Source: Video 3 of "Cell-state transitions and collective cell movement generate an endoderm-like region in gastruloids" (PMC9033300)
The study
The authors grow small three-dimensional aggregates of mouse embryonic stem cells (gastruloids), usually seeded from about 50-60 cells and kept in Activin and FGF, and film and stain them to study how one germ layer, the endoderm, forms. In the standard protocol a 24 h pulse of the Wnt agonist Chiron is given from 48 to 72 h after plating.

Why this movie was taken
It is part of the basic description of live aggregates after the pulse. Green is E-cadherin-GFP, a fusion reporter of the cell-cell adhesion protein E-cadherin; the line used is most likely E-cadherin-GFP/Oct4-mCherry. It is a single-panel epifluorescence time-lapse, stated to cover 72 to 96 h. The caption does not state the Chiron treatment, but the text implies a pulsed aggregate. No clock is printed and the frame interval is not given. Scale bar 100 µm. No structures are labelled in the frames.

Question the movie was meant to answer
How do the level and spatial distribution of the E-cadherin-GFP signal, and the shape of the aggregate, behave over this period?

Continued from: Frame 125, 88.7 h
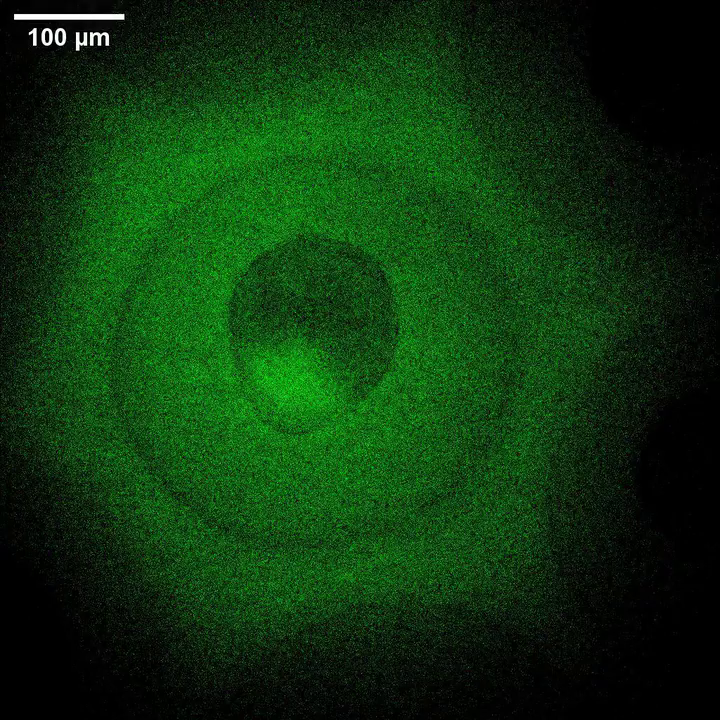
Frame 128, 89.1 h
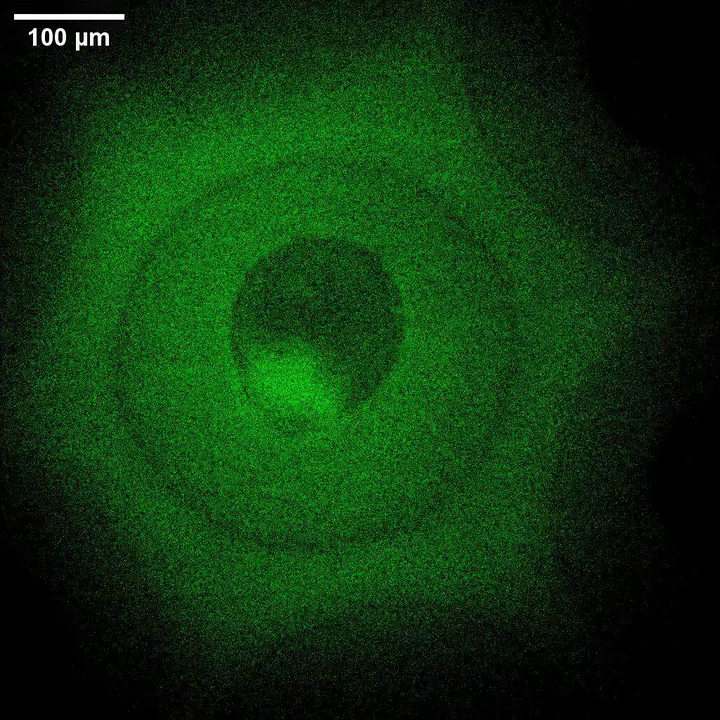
The gastruloid keeps its two-part organisation over these 20-odd minutes, with a broad E-cadherin-low cap and an E-cadherin-GFP-rich domain at the narrower pole, but further lengthening cannot be confirmed. Its width stays near 155 µm. The thin dim rim that closed the narrow pole at 88.7 and 89.0 h is broken and faint by 89.1 h, so that end only looks blunter. Tissue there now matches the medium in brightness, and a small tilt or focus change could hide its edge without any retraction of cells.

The domain stays obliquely elongated, and its end beside the cap flank now seems to reach the margin. Adhesive cells may be coming to lie at the surface as the E-cadherin-low covering thins, though blurred light from the domain could mask a remaining layer. The flank at this junction forms a sharp corner at 89.0 h that softens by 89.1 h, too brief to count as reshaping. The domain-cap contrast persists, again favouring regional retention over uniform E-cadherin loss.

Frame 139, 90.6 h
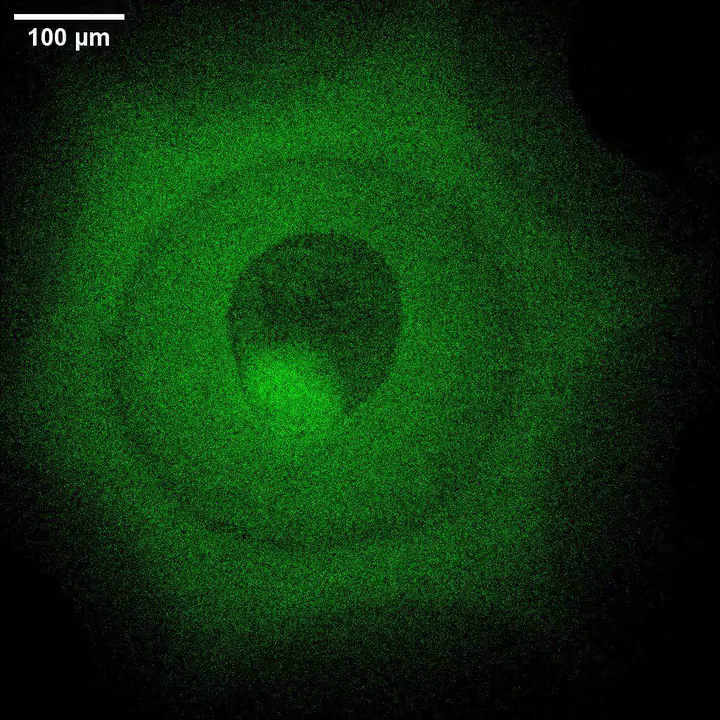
The gastruloid's E-cadherin-rich cells now appear to occupy the narrow pole, instead of lying behind a layer of E-cadherin-low cells. Over these 90 minutes the E-cadherin-GFP-rich domain extends about 15-20 µm toward that pole, mostly after 89.8 h, and turns from oblique to more nearly along the long axis. A trace of the dim rim still closes the pole at 89.7 h but is gone by 90.6 h, leaving dim tissue only along the flanks, one ending in a sharp point beside the domain.

The adhesive cells may be advancing as a cohesive group while E-cadherin-low cells spread back along the flanks, as sorting or axial extension would produce. This weakens my 86.3 h argument against a bud. However, the tip blends into the medium, so defocus or tilt could smear the domain and hide a thin covering, and total length is uncertain.

The cap stays broad, dark and about 155 µm wide, while the domain keeps its signal, so E-cadherin loss is still not uniform.

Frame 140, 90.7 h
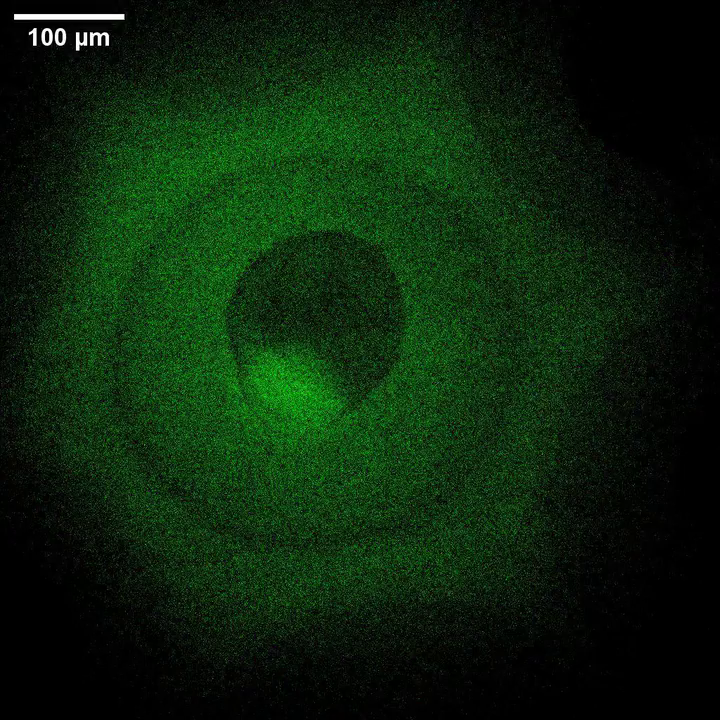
The gastruloid keeps its two-part organisation over these few minutes: a broad E-cadherin-low cap, still about 160 µm wide, and an E-cadherin-GFP-rich domain at the opposite end, edged by dim tissue along both flanks. The medium loses over a fifth of its brightness and the domain only about an eighth, so its cells show no sign of losing E-cadherin, and its contrast with the cap persists. Whether this means a real gain cannot be told from one step in illumination.

The domain now looks more compact and oblique again, with a crisper, slanted border against the cap, and its faint glow seems to reach less far toward the pole. Cells are unlikely to retreat as a group this quickly. Judged against the medium at a fixed level, the domain's outer limit has not moved back, so the dimmer light is the likelier reason for the compact look and the advance seen at 90.6 h still stands. The pole blends into the medium, so whether E-cadherin-rich cells lie exposed at the surface there remains unresolved.

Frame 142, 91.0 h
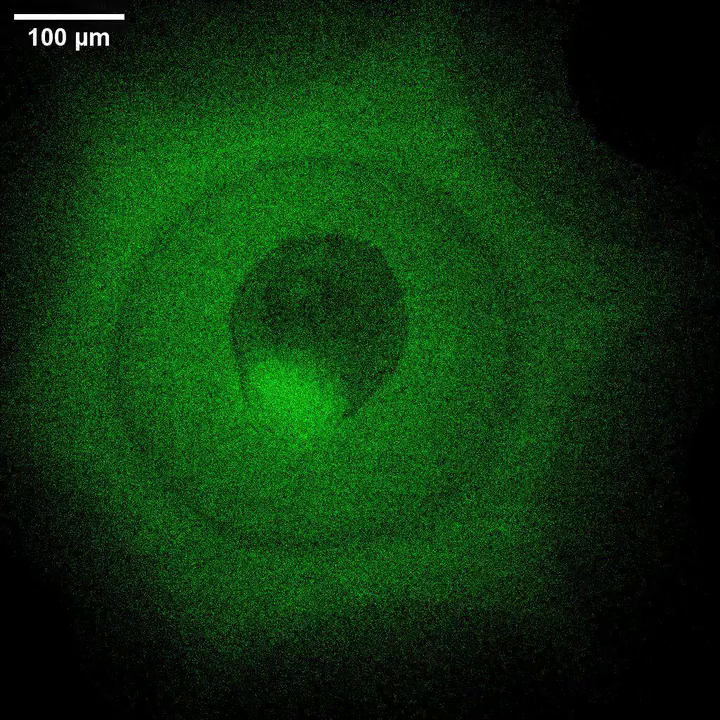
The gastruloid holds its two-part organisation over these roughly 20 minutes, drifting a few micrometres as a whole while its E-cadherin-low cap stays about 160-165 µm wide. The E-cadherin-GFP-rich domain moves with it and keeps its place between the two dim flanks, at most a few micrometres farther out than before.

The domain looks brighter and rounder, and its glow again reaches farther toward the pole, largely because the light has recovered: medium and cap have brightened too. But the medium is still slightly dimmer than at 90.6 h, whereas the domain is already a little brighter than it was then. Its cells may be starting to gain E-cadherin signal, by packing together, making more, or coming out from behind dim tissue. The change is still small. The domain's reach now matches or slightly exceeds that at 90.6 h, so its outward spread over the past hour appears real rather than blur, although a slow roll would give the same picture.

The dim strip along the nearer flank can now be followed farther beside the domain, and the opposite flank still ends in a point. E-cadherin-low cells therefore probably still cover the domain's sides, although the pole itself has no visible edge, so whether adhesive cells are exposed there remains open.

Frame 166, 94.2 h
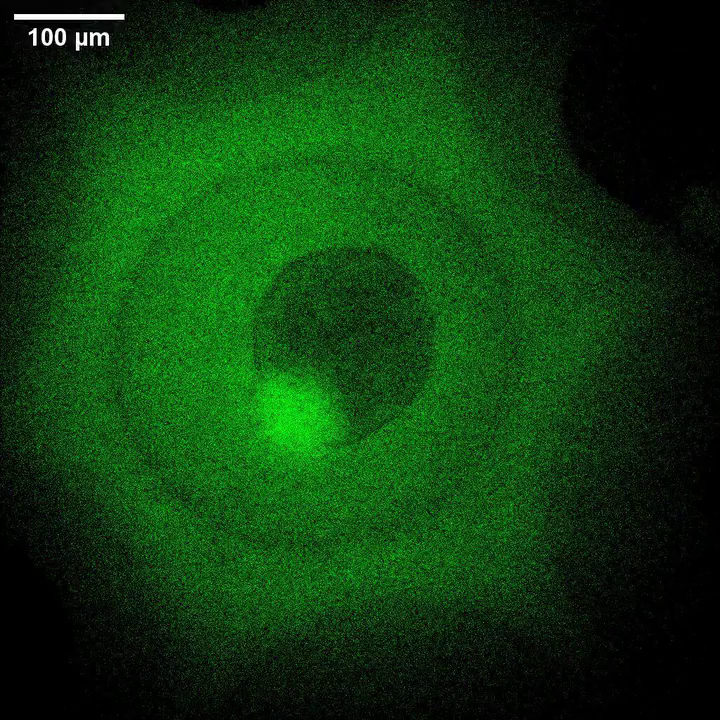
The gastruloid's E-cadherin-rich cells now form a compact group at one side of the narrow pole, projecting well beyond the E-cadherin-low body, so the whole aggregate lengthens from about 195 to 210 µm while its width stays near 165 µm. The domain changes gradually from an oblique patch to a rounder one about 70 µm across. It also brightens steadily throughout: its excess over the medium grows by more than half, from about 1.5 to 1.75 times the medium's brightness. Its cells may be packing together and concentrating E-cadherin at their contacts, or making more of it, but moving into better focus or out from behind other tissue would also brighten it.

The domain first moves several micrometres farther from the body until about 92 h, then shifts some 20 µm around it toward the nearer flank. The dim strip there shortens to a trace, so E-cadherin-low cells no longer clearly cover both sides. On the other side, the sharp point becomes a rounded lobe of dim tissue curving around the domain. This fits adhesive cells segregating to the surface as E-cadherin-low cells rearrange beside them, although a slow roll could contribute. The body stops darkening over these hours, at just under half of the medium's brightness, so the two regions now diverge through the domain.

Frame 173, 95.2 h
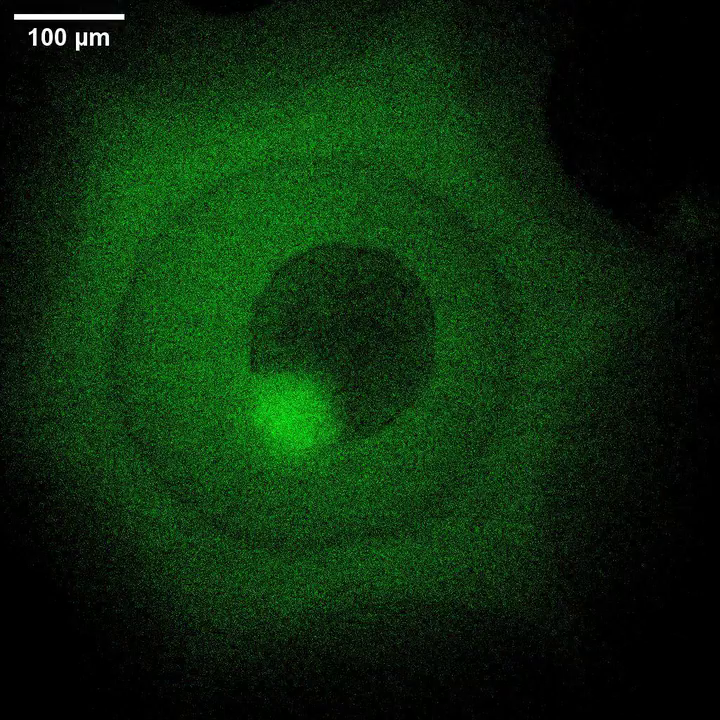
The gastruloid keeps its E-cadherin-rich cells as a compact group at one side of the narrow pole, and the arrangement that appeared by 94.2 h now looks stable rather than transient. The domain stays about 70 µm across and its outer edge shifts only a few micrometres, so the faster repositioning has slowed or stopped. It dims slightly as the medium dims but still stands out clearly, so E-cadherin shows no selective loss there. That persistence makes a brief focus change a less likely cause of the earlier brightening, though a lasting roll would also persist.

Dim tissue on the nearer flank now ends in an abrupt corner at the domain, with no clear strip beside it. The adhesive cells probably reach the surface there, as expected if they segregate from the E-cadherin-low body, although their glow could mask a thin covering. The E-cadherin-low body stays smooth and about 165-170 µm wide, with its lobe still curving beside the domain, so both populations remain cohesive without further clear elongation.

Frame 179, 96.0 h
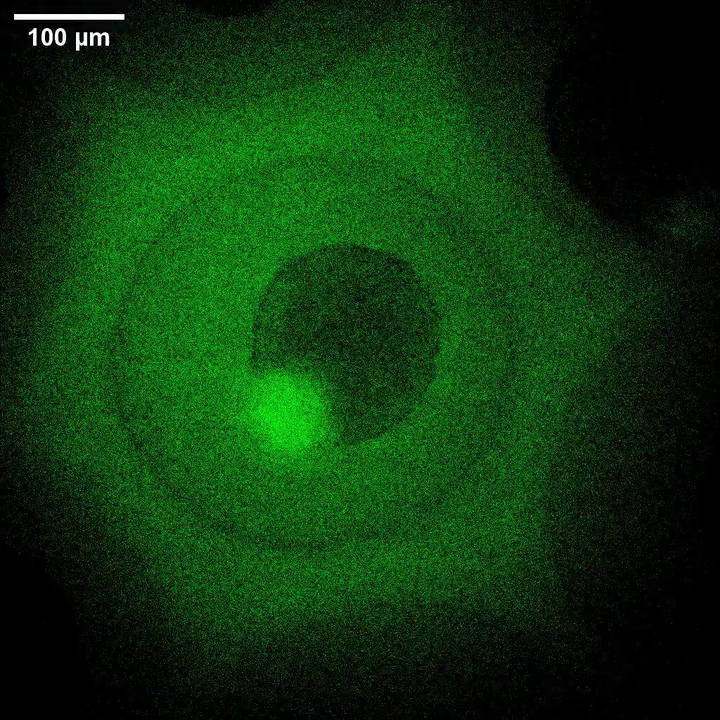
The gastruloid ends the movie with its E-cadherin-rich cells still gathered at one side of the narrow pole, projecting from a cohesive E-cadherin-low body about 170 µm wide. Over these 50 minutes the E-cadherin-GFP-rich domain keeps its size, about 70 µm, and shifts at most a few micrometres relative to the body. That could be slow continued segregation, but a small roll or focus change would look the same. Its brightening follows the medium and its excess over it is level, so the gain of the preceding hours has stopped. The E-cadherin-low lobe beside it tapers to a sharper tip.

From 72 h to now, the aggregate has grown and become modestly elongated, about 215 µm long including the projecting group. The adhesive group has gone from apparently enclosed to apparently at the surface, while its signal first fell and later rose. This favours regional retention of E-cadherin and sorting over uniform loss. These cells could be endoderm-forming cells that stayed epithelial, but without a fate marker they could also be remaining pluripotent cells.

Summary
This gastruloid's cells hold together through E-cadherin. In the mouse embryo, mesoderm-forming cells switch it off while endoderm keeps it (PMC8277579). At 72.0 h the aggregate is a compact ball of 120-130 µm with one off-centre E-cadherin-GFP-rich domain about 50 µm wide. Until about 77 h both the domain and the rest dim against the medium, and the domain briefly shows two centres (73.3-75.0 h) before becoming one. The aggregate grows, becomes a mild ovoid by about 79 h and is egg-shaped by 84.1 h, with the domain near the narrower pole and the rest forming a broad E-cadherin-low cap. From about 84 to 92 h the domain's centre moves steadily outward, from about 35 to 87 µm from the centre of the E-cadherin-low body. The dim rim at the pole is lost to view by 90.6 h. Between about 92 and 94 h the domain shifts to one side. From about 90.7 to 95 h it brightens strongly. By 96.0 h it is a compact group about 70 µm across, projecting from a body about 170 µm wide. Differential adhesion probably contributes, but cell movements were not resolved and a slow roll could account for part of this.

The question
The movie answers partly. Spatially, E-cadherin-GFP does not fade uniformly: one domain persists from 72.0 to 96.0 h, goes from apparently enclosed (79.0, 84.1 h) to apparently at the surface (90.6 h onward), and ends compact and projecting. In level, its brightness relative to the medium falls from about 1.4 to 1.2 by 77 h, changes little until about 86 h, creeps up to 90 h, then rises to about 1.8 by 95 h. The cap falls from about 0.8 to under 0.5 of the medium by about 90 h and then levels off. Neither measures protein amount, because fluorescent medium, thickness, focus, illumination and rolling all contribute. The shape goes from round to a length-to-width ratio of about 1.1 by 79 h, about 1.2 by 88.7 h, and 1.25-1.3 from 92 h if the projecting group is included (about 215 by 170 µm at the end). Fate is unmarked, only one aggregate is shown, and its Chiron treatment is implied rather than stated.

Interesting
1. A single E-cadherin-rich domain seems present at 72.0 h, yet it splits into two centres about 30 µm apart for some two hours. In a two-photon movie from the same study, a single plane at 76-81 h shows more than one E-cadherin-bearing patch. The one domain here may therefore blur several clusters that later merge. Moderate confidence. Light-sheet imaging from 48 h, with T and Sox17 reporters, would test this.

2. Both regions dim by similar amounts between 72 and 77 h, so their difference hardly changes. A general E-cadherin decline may thus be laid over an asymmetry already present; other aggregates filmed during the pulse also lose signal. Low to moderate confidence, since thicker tissue and medium fluorescence affect both regions. Confocal imaging with a constitutive membrane marker for normalisation would tell.

3. The domain brightens late, as it appears to reach the surface, whereas in another of the study's two-photon movies E-cadherin signal shrinks to a few cells by about 95 h. Its cells may be compacting or making more E-cadherin, or an aggregate already asymmetric in depth may simply be rolling so that dim tissue no longer covers the domain. Low to moderate confidence. Three-dimensional imaging of the same aggregate, plus E-cadherin-blocking antibody or myosin inhibition, would separate these.

